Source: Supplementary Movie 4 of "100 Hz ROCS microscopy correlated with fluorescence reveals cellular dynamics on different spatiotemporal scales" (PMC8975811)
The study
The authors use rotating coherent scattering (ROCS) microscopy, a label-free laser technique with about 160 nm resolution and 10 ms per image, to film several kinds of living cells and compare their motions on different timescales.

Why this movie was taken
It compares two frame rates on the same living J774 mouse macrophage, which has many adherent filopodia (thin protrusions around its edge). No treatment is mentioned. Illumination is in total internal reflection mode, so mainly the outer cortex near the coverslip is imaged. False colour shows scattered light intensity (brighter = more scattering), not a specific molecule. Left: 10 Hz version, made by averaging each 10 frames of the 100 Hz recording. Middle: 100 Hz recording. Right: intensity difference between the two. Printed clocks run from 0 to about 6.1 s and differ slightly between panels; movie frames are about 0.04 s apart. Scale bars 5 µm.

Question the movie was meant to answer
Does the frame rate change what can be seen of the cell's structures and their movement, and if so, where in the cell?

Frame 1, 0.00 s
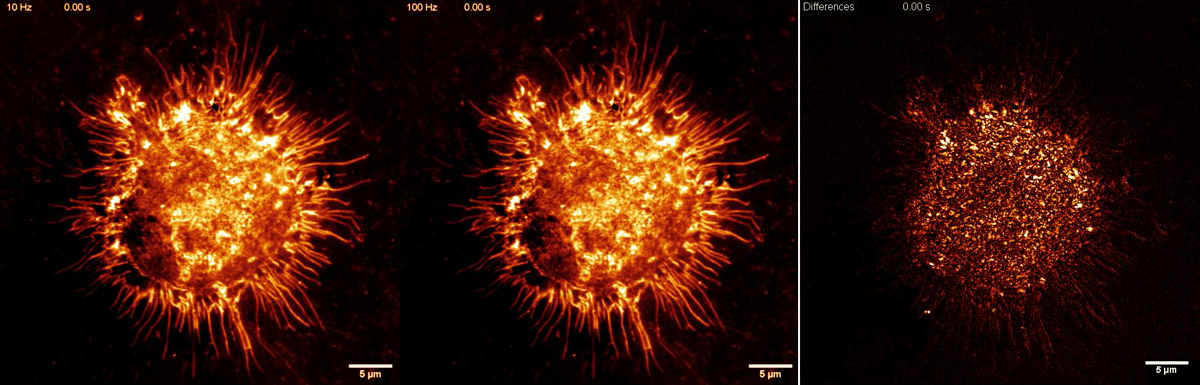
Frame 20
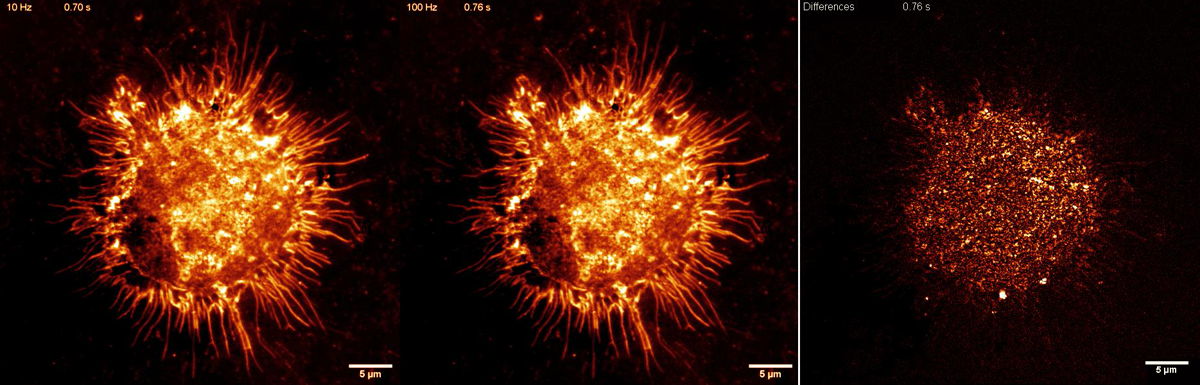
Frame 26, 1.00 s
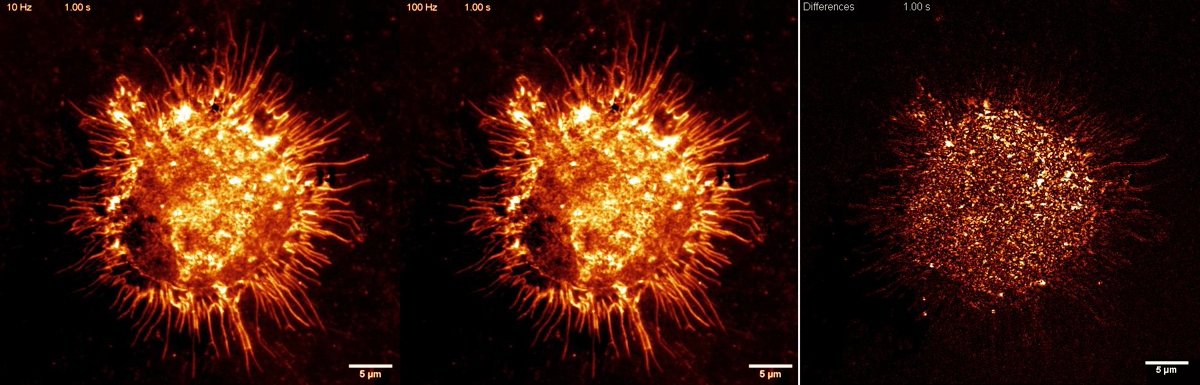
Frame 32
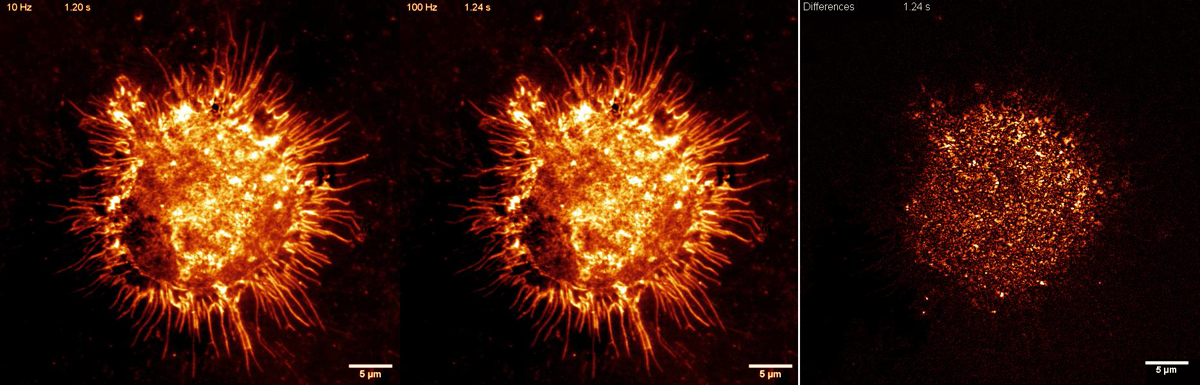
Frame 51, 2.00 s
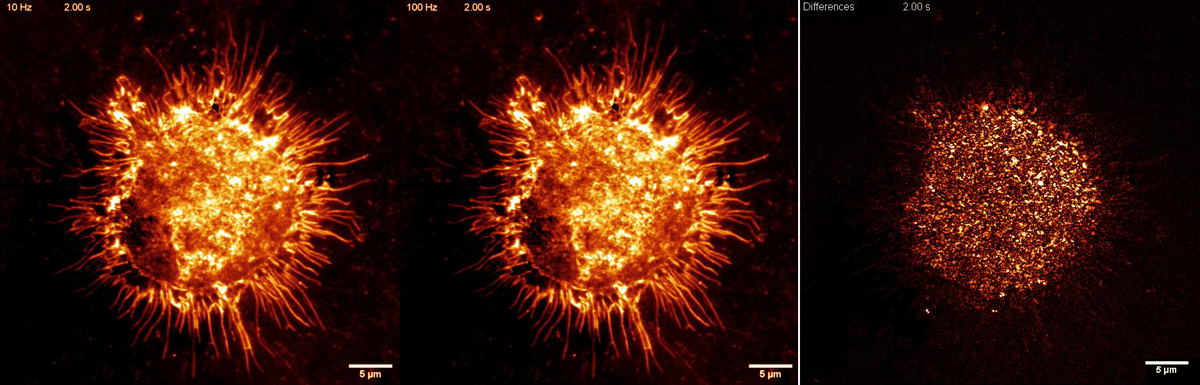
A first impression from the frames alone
A fixed cortical site repeatedly flares and switches scattering level. Seen: the difference signal recurs at this one place from the first to the last frame (for example frames 1, 18, 83, 86, 87, 97, 136, 139, 153). It stays strong at some mid-window moments when the body is quiet. The notes record a rise of about a quarter within about 40 ms (3.24-3.28 s), a partial fall near 3.48 s, a slower dip and a steep recovery before 6.08 s. Inference: a confined object with preferred states, such as a vesicle docking and undocking, an early uptake pit, or a membrane patch snapping between heights, rather than random cortical jostling. Two neighbouring clumps in the tuft brighten over the same seconds, so the site may feed or drain the tuft.

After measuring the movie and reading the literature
One flickering cortical patch, repeated switching not shown
On the underside of one resting macrophage, one patch about one micrometre wide flickers about three times more strongly than the typical cell surface for all six seconds and once brightens abruptly, but repeated switching between fixed states is not shown.

Tests that cannot be run come first: no label, no height measurement and no linear 100 Hz data, so what the object is and why it flickers are untested. The evidence is one site in one cell over 153 displayed frames.

A resting macrophage presses a restless cortex against the glass. One patch about a micrometre wide, just inside the edge below the tufted protrusion, flares in all nine cited frames. Its frame-to-frame changes rank first of 63 local peaks, 2.9 times the body median, and at the 99.8th percentile of equally bright pixels. The quoted rise of 23%, partial fall, dip and recovery are present, without matching image shifts or brightness jumps in the central body. It is not alone: relative to local background a rim site is stronger, and right-edge sites vary as much over seconds.

Does it switch? The answer depends on the window. Over the whole patch, one level suffices. In the central 5x5 pixels two levels are favoured and none of 150 surrogates matches, which goes against my first reading. But the bright mass also moves by roughly half a micrometre, so a small window sees it come and go. Just left of centre there is one main bright episode, starting in a single 40 ms step at frame 83 and fading slowly; and 64.5% of sites sampled from the most variable 3% of the body score as two-level at least as strongly. Repeated switching between states is therefore not shown; nor is it excluded, because weak switching would often be missed. Steps are somewhat burstier than surrogates. The signal's memory is that of equally bright cortex. Feeding or draining the tuft is not supported: levels agree with chance, though steps share a faint positive correlation.

The simplest reading is a confined cluster of mobile scatterers, such as folded membrane, a microvillus-like tip or cortical actin, that reshapes and shifts; a vesicle cluster is the main rival. This is inference.

Strong flicker spots appear in all four other scored movies (6, 4, 2 and 1 peaks at 2.5 times body or more), some of them edges or possibly particles; two look like this compact patch. The source paper reports high cortical dynamics in this cell and shows local hot spots elsewhere, but not this site. An earlier ROCS paper reports the same kind of fluctuation in J774 cells, and T-cell microvilli show similar fixed, flickering spots. It is a real but ordinary case; a linear 100 Hz trace with many events could test preferred positions.

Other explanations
1. One vesicle or small vesicle cluster in a cortical pocket, about 25%. For: confined, shifts 0.4-0.7 um, and the paper says vesicles scatter strongly. Against: irregular and wider than 160 nm resolution. A cluster is not excluded.
2. An object with preferred states (docking or snapping), about 12%, raised after the small-window test. For: two levels at 5x5 px, abrupt step at frame 83, heavy-tailed steps (kurtosis 1.2 v surrogate 95th percentile 0.39; largest step p=0.034). Against: lost at 9x9 px, gradual exit, one main episode, and equally common at other variable sites. Test power at 9x9 is 0.67-0.87 if switching gives 70% of variance, 1.0 at 80% or more, but only 0.02-0.38 at 50%, so weak switching is not excluded.
3. Uptake pit, about 2%: no directed disappearance in 6 s.
4. Display, drift or averaging artefact, about 1%: checks.
Contributor, not exclusive: coherent interference can turn small motion into large brightness change; the earlier ROCS paper says unresolved structures are partly overlaid with speckles. Not separated here.

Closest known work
Nearest optical result, opened: PMC4964612 (earlier ROCS paper, J774). Same: strong local cortical fluctuations, speckle changes and SD activity maps, attributed to fast actin reorganization. Differs: no single fixed site is followed in the passages read.
Nearest behaviour, opened: PMC4361759 (TIRF of T-cell microvillus tips). Same: small spots with minimal lateral shift (rare jumps of tenths of a micrometre) whose brightness fluctuates in under a second on top of 5-10 s changes. Differs: labelled membrane, T cells, about 5 Hz.
PMC8975811 (source, opened): same cell and method, site not described.
PMC10081331 (opened passages): iSCAT contrast changes from axial motion of clathrin-coated pits and ER sheets in COS-7.
Not opened, abstracts only: PMC10787898 (membrane height fluctuations, HeLa), PMC10202956 and PMC5802837 (podosome oscillations).
Left as new: only the 6 s description of this one patch, with a three-fold flicker and one abrupt lateral/brightness change.

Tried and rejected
- Plain one-level reading: holds at 9x9 and 13x13 px, fails at 5x5 px, so withdrawn as a general claim. Result depends on window and offset (5x5 BIC from -14 to +61).
- My first telegraph control (BIC +106 to +159) was too easy; replaced by the power test.
- Distinct correlation time: not different from brightness-matched sites.
- Alternation between left and right halves: level r=-0.55, inside its circular-shift null (-0.67 to 0.63); step r=-0.06. No seesaw shown.
- Tuft feeding or draining: levels within null. Step correlation slightly positive (median 0.13, null-median SD 0.05; 99th percentile 0.21 v null 95th 0.17), cause unknown.
- Whole-body brightness: level r=-0.47, not tested against a null; step r=0.16.
- Movie 22 was first judged to lack a stand-out by local ratio; with common scoring it has four peaks at 2.5x or more.
- Cannot be run: linear raw 100 Hz trace (movie shows every fourth frame, compressed false colour), labels, height-sensitive imaging, dwell times on many events.

